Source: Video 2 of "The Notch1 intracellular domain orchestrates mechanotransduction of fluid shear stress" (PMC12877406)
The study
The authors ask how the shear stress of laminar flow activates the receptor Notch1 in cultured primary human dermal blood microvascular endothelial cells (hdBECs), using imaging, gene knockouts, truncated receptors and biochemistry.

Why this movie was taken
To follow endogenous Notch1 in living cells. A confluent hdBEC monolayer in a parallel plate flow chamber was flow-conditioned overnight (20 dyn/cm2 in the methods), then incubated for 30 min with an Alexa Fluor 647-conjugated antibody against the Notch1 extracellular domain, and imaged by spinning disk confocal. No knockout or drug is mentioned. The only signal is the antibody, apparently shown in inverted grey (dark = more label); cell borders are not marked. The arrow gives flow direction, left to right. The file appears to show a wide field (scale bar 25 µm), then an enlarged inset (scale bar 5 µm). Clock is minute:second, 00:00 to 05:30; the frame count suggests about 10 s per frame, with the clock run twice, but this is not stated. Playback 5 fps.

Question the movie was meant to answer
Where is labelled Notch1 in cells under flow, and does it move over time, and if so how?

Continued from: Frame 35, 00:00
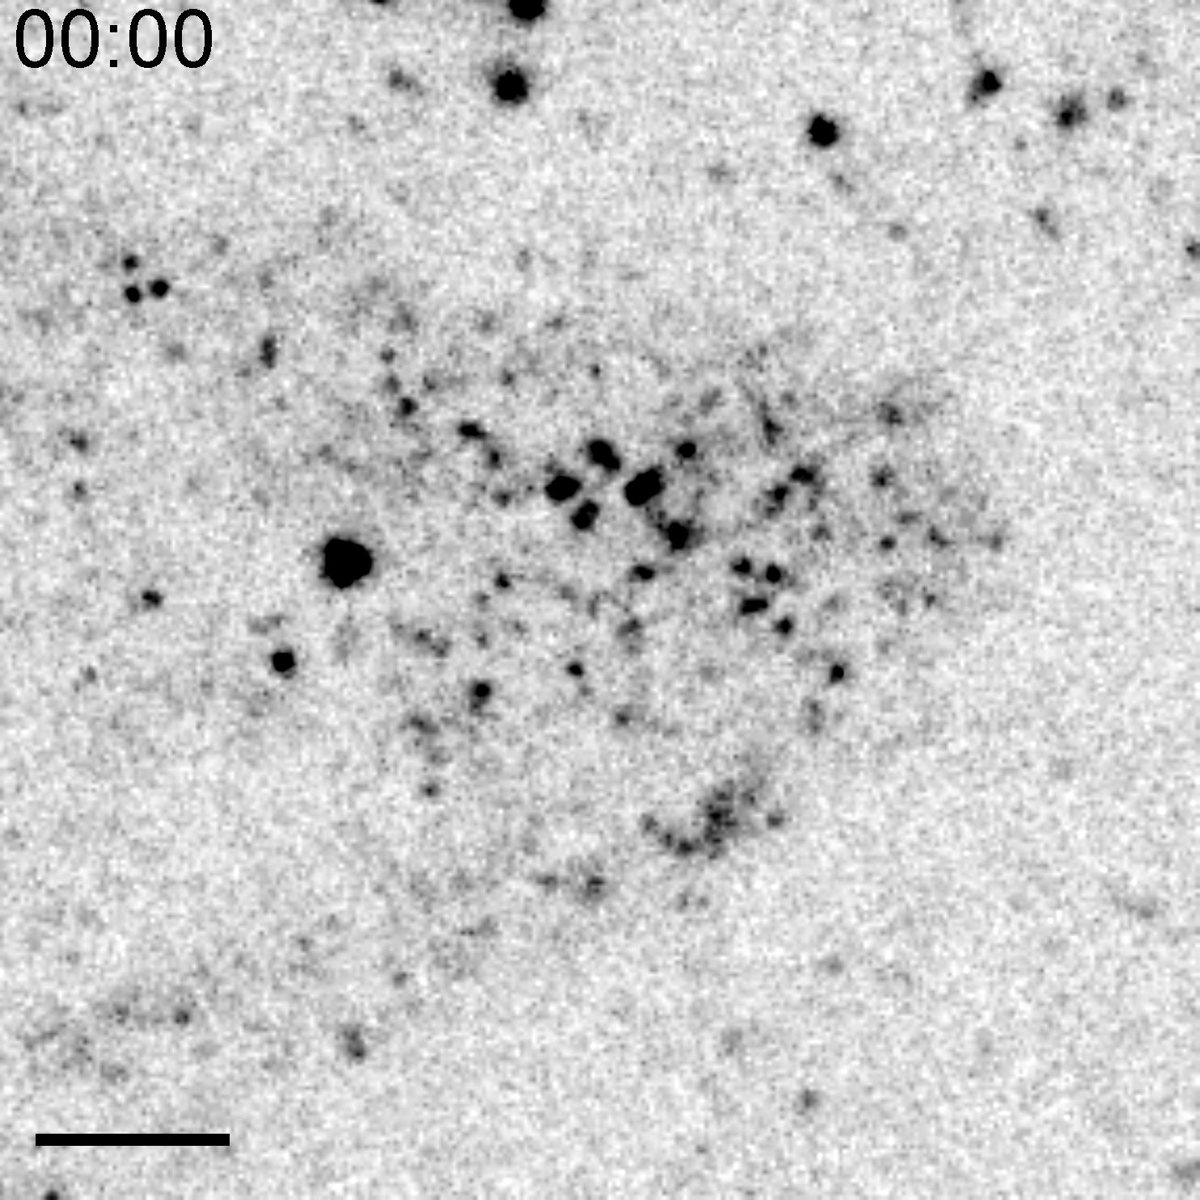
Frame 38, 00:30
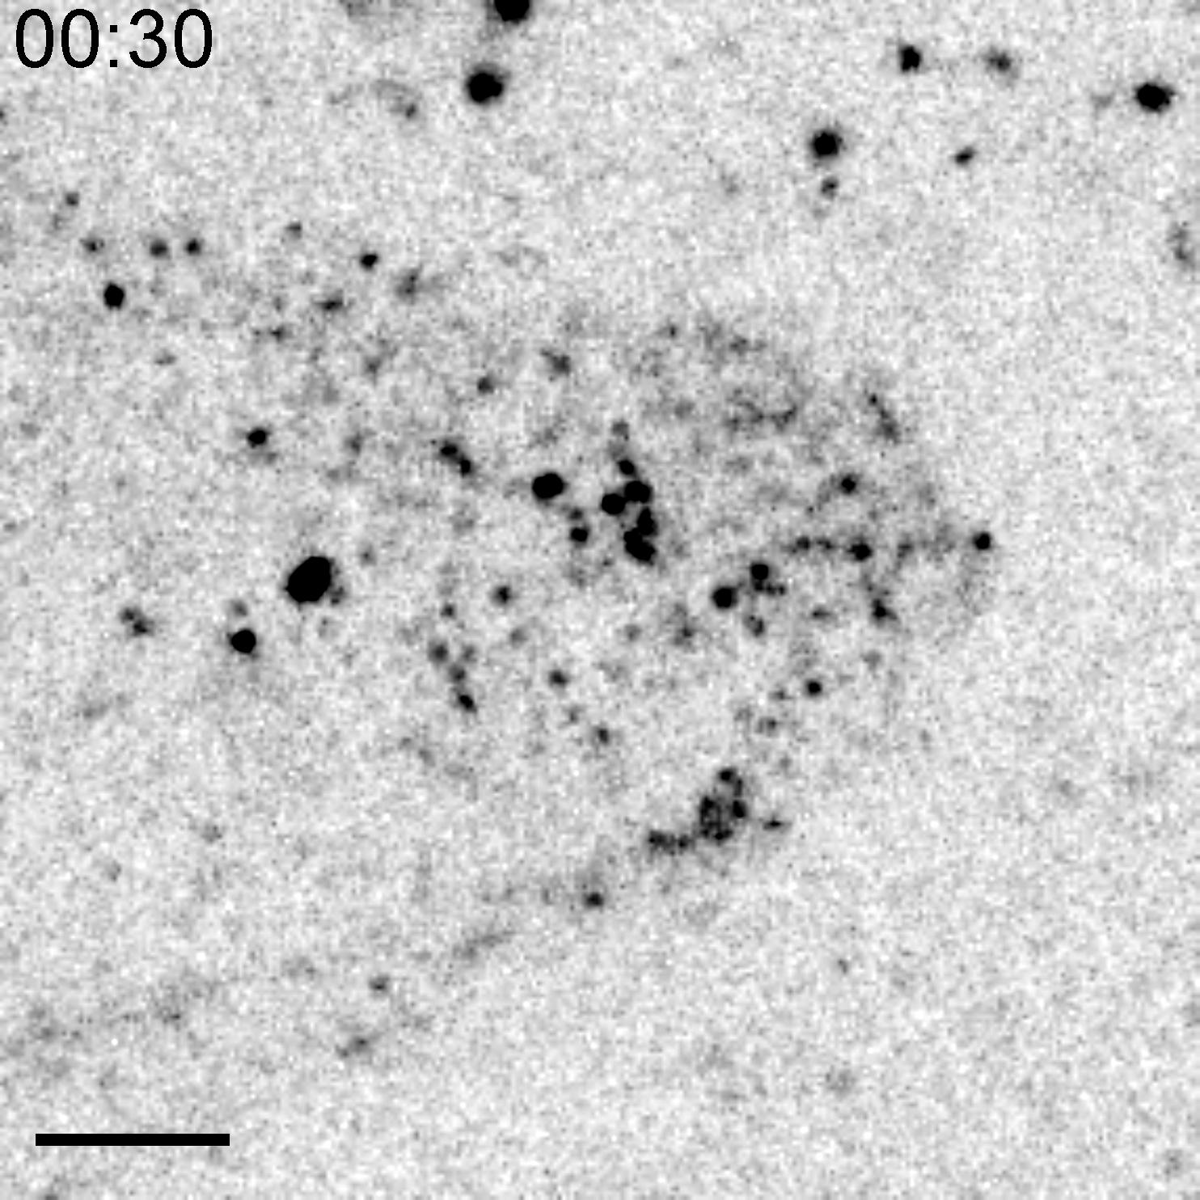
Some Notch1 structures in this cell end now move against the flow while its outline stays put. The largest punctum travels about 1 µm upstream in 30 s, in near-equal steps. A bright spot on the central cluster's downstream side also shifts about 1 µm and closes up with it, and several smaller puncta drift 0.5-1 µm upstream, tending toward the lower flank. The front moves by no more than about 0.3 µm and the dense flank patch hardly shifts, so stage drift or retraction of the whole end does not explain this.

I earlier called coarse-puncta movement mostly local shuffling; here part of it is directional. About 1-2 µm/min is slow for sustained motor runs on microtubules, but similar to actin retrograde flow in other cells. The faintest puncta in the tip cannot be followed singly, but their pattern as a whole shifts about 0.6 µm upstream, three times as far as the flank patch. Surface clusters coupled to cortical actin are therefore plausible, though endosomes moving intermittently inward remain possible for the larger spots. Thirty seconds is short.

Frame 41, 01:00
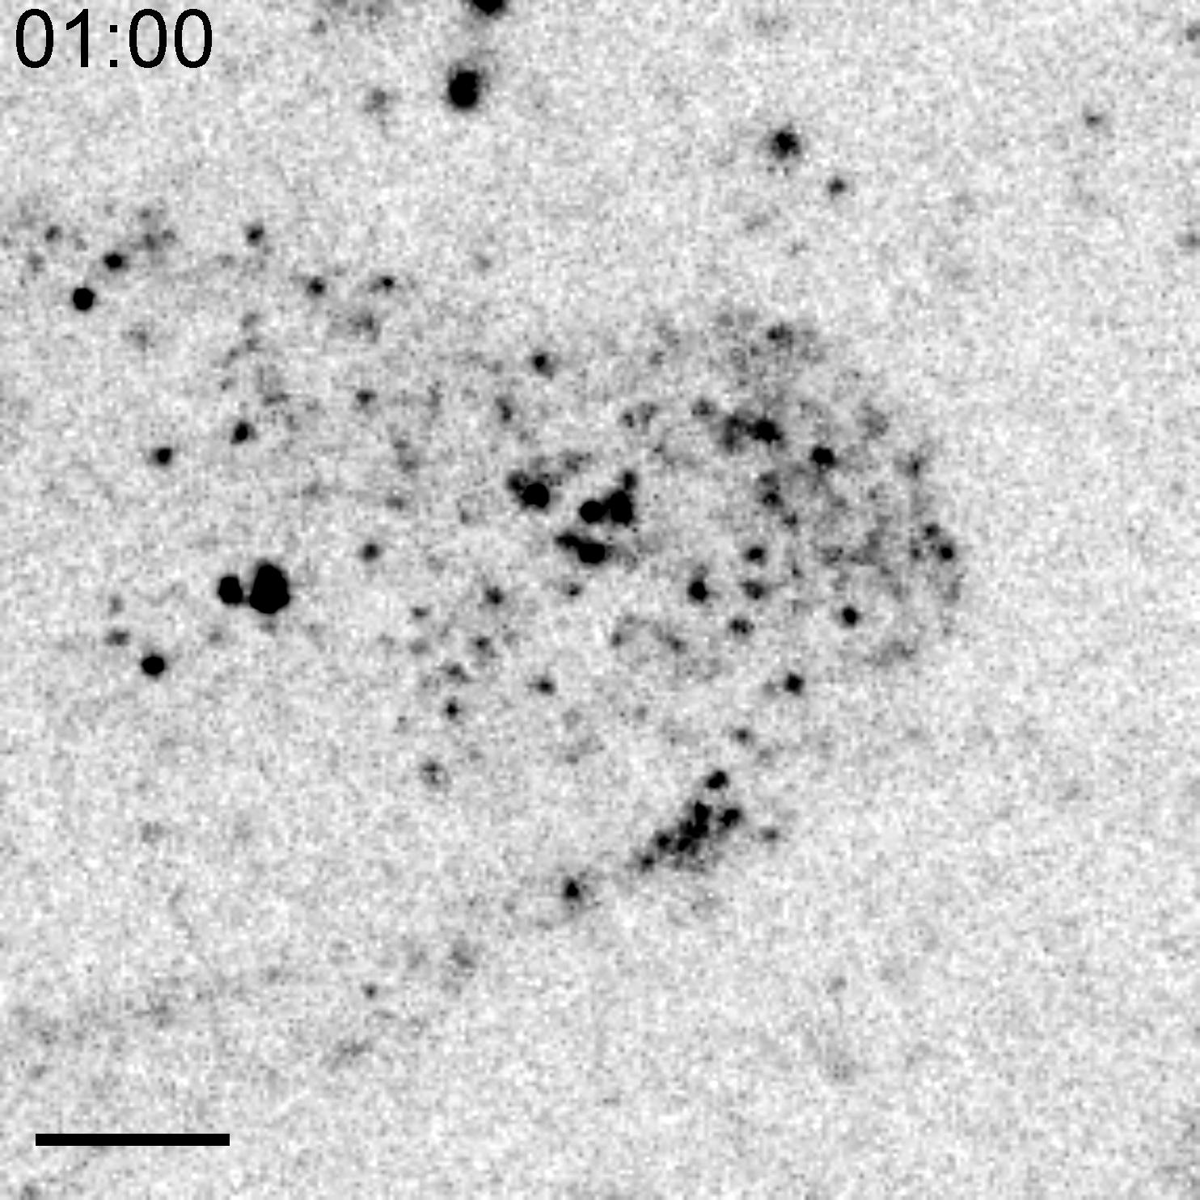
The cell end keeps moving Notch1 puncta against the flow, but now the end itself also slips upstream. Its front, the flank patch and a bright punctum in the cell above all shift by about 0.5 µm, so cell movement, or some stage drift, accounts for part of the motion. Several puncta exceed this: the largest again moves about 1 µm, the lower part of the central cluster about 1.3 µm while the upper part moves about 0.5 µm, and a punctum upstream of the cluster about 2 µm, mostly in one late jump.

The unequal rates show that these structures do not ride on one sheet. Steady slow movers still fit coupling to retrograde actin flow, whereas the jump, if it is the same punctum, looks more like a motor-driven endosome. The largest punctum also gains a bright companion just upstream, which could be endosome fission, two overlapping vesicles separating, or one entering focus. The downstream pool remains, so inward movement has not visibly emptied it.

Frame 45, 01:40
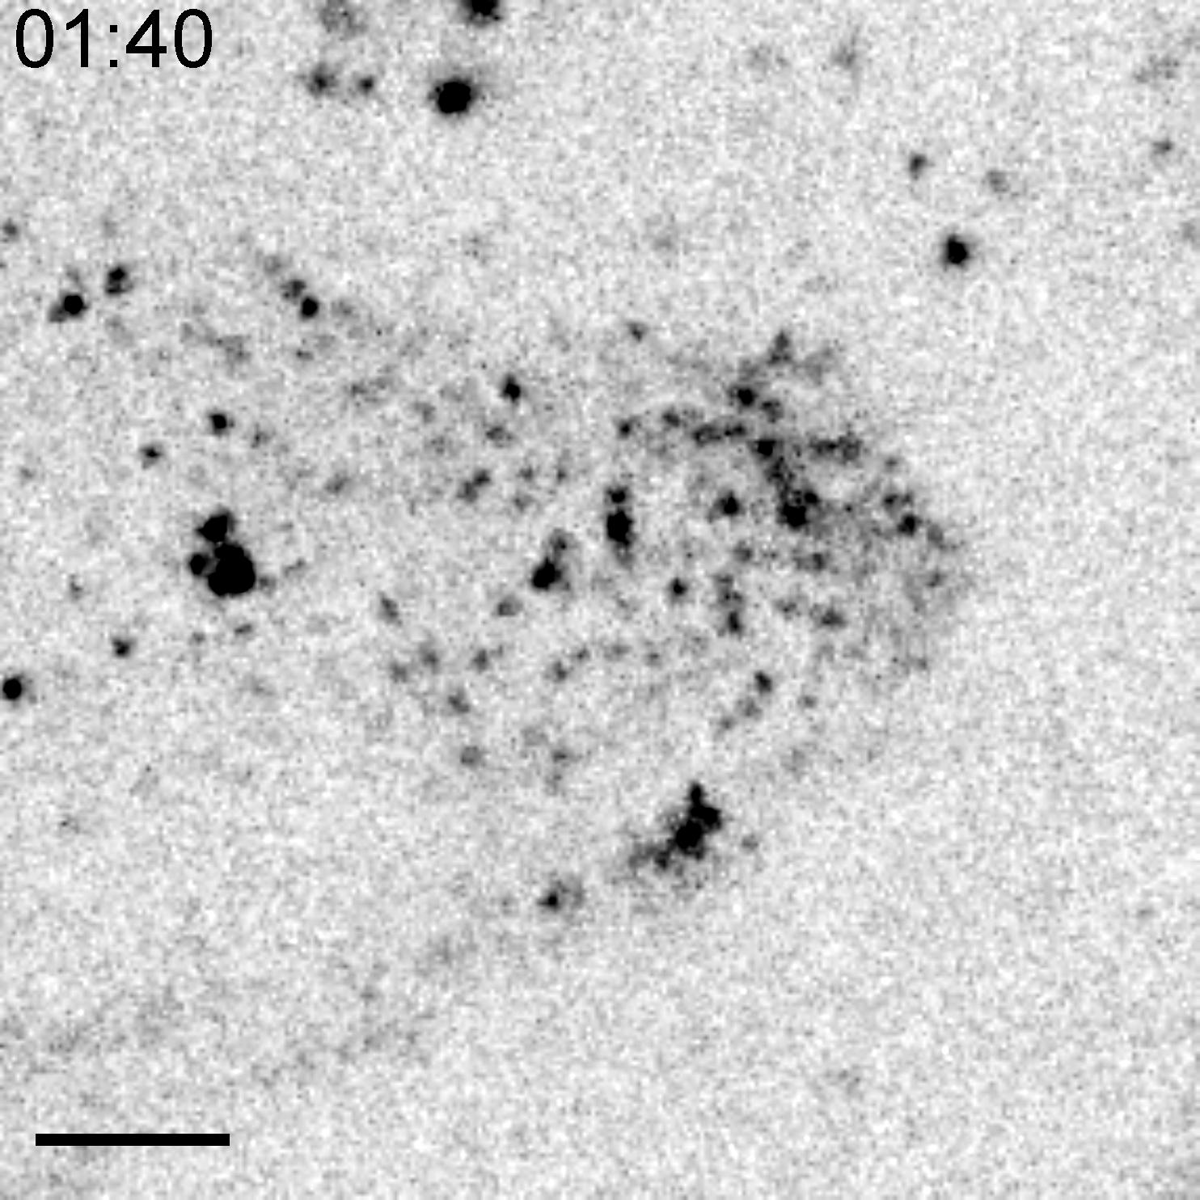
The cell end now shows fast Notch1 transport on top of the slow upstream drift. The central cluster breaks up: its upstream punctum edges away, then apparently jumps about 5 µm against the flow in 10 s and closes on the largest punctum, making a tight group. That is about 0.5 µm/s, typical of microtubule motors and too fast for actin retrograde flow, so this is probably an endosome heading inward, possibly to dock or fuse. Its identity across the jump is inferred. The largest punctum advances about 1 µm, then stalls and takes part in this gathering, so I now favour an endosome over the surface cluster I suggested.

Beside this cell end, another bright punctum jumps more than 4 µm downstream, then nearly stops, so fast movement is not exclusively upstream. Within the tip, fine label condenses into a streak, perhaps clustering or focus, but the front holds. The downstream pool therefore persists while endosomes leave or rearrange behind it.

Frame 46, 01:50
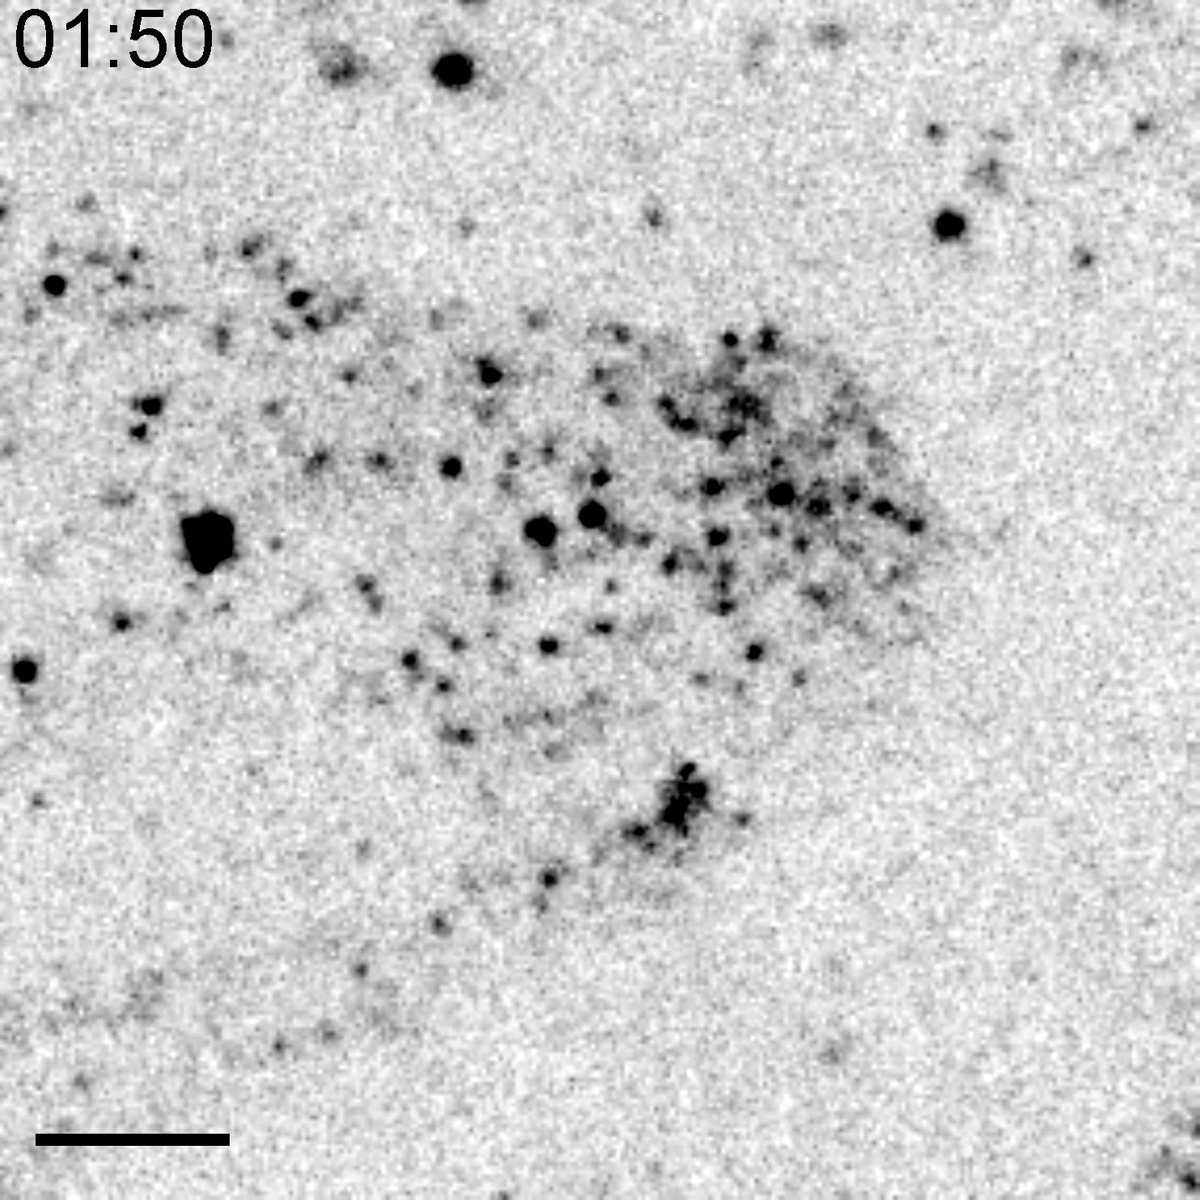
The cell end draws its recently gathered Notch1 endosomes together: the tight group, distinct spots 10 s ago, is now one compact mass with no separate members. Because nearby puncta look sharper, defocus is unlikely to have merged them, so this supports docking or fusion, although vesicles stacked within the resolution limit would look the same.

The whole field steps sideways by about 0.55 µm and upstream by about 0.25 µm, in every cell alike, so this is stage drift rather than transport. It accounts for the front's and the flank patch's small upstream shift and for most of the tip puncta's. A punctum upstream of the cluster goes further: it apparently moves about 1.5 µm against the flow beyond that drift and ends beside another, but nothing repeats the 5 µm jump, so fast transport is intermittent.

The tip streak resolves into separate puncta, so my earlier suggestion of clustering now looks less likely than a focus effect. The downstream pool remains.

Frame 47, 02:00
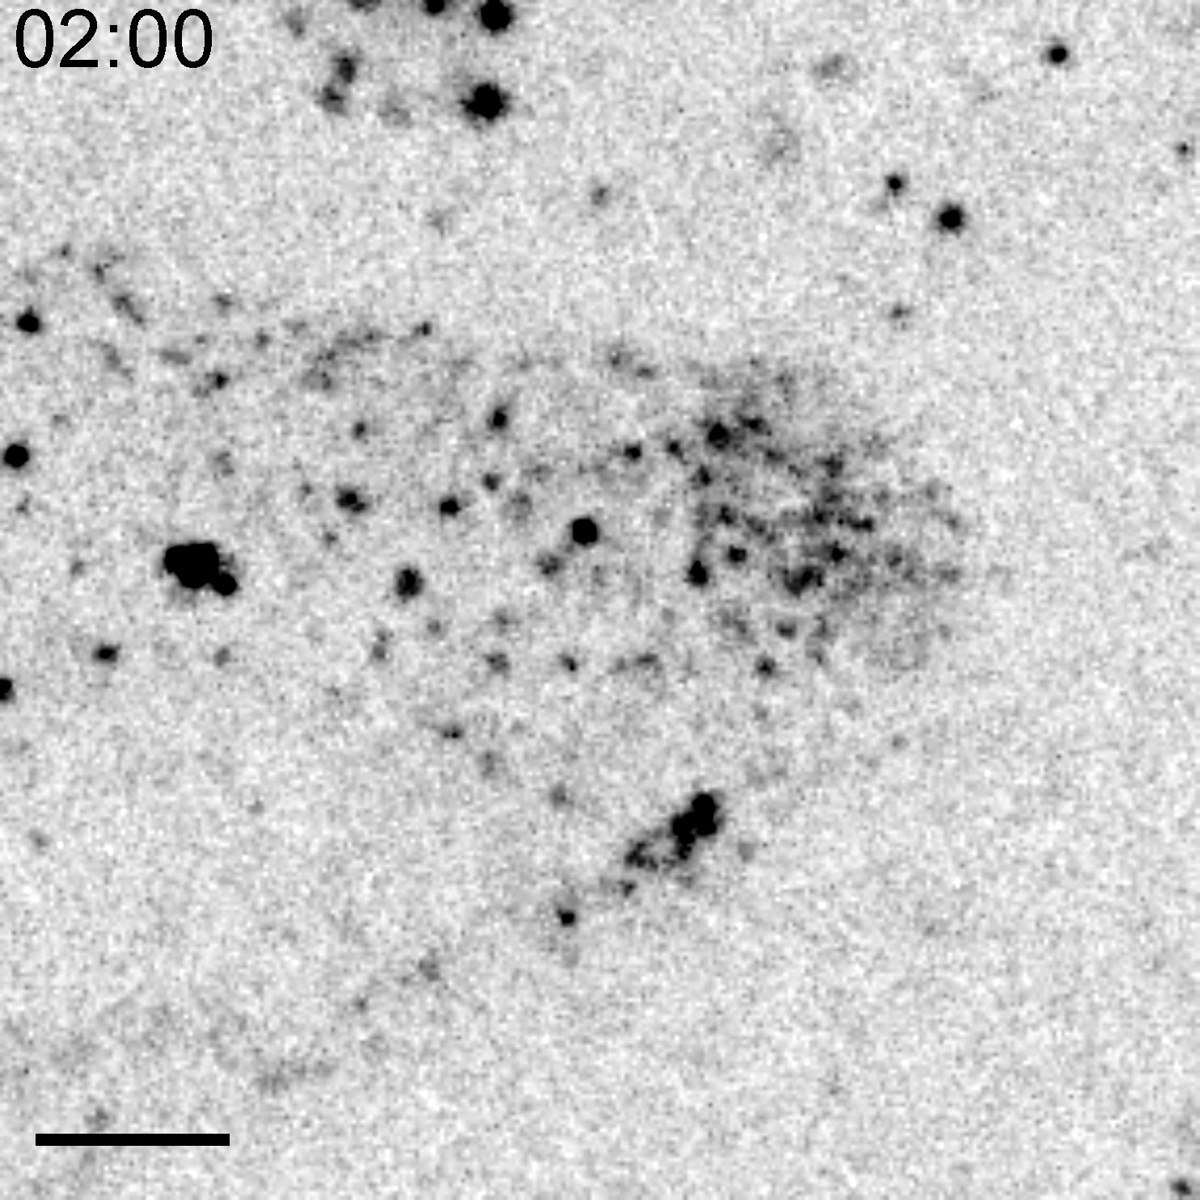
The cell end sends another Notch1 structure rapidly inward while its downstream front stays in place. One member of the bright central pair apparently leaves and reappears about 3.5 µm upstream, dimmer. At about 0.35 µm/s, this fits a microtubule-driven endosome and shows that the earlier fast jump was not isolated, although its identity across 10 s is inferred.

The upstream mass reopens into lobes with a distinct spot on its downstream side. My suggestion of fusion is therefore weaker: these are more likely endosomes docked or crowded together.

The whole field steps back sideways by about 0.8 µm and downstream by about 0.2 µm, so the slight downstream shift of the flank patch and front is stage drift, not protrusion. Several upstream puncta slip 0.3-0.8 µm against the flow despite it, which favours movement within the cell over whole-cell retraction. Tip puncta look fainter and rearranged, probably partly from focus, so I cannot match them reliably, but the downstream pool persists.

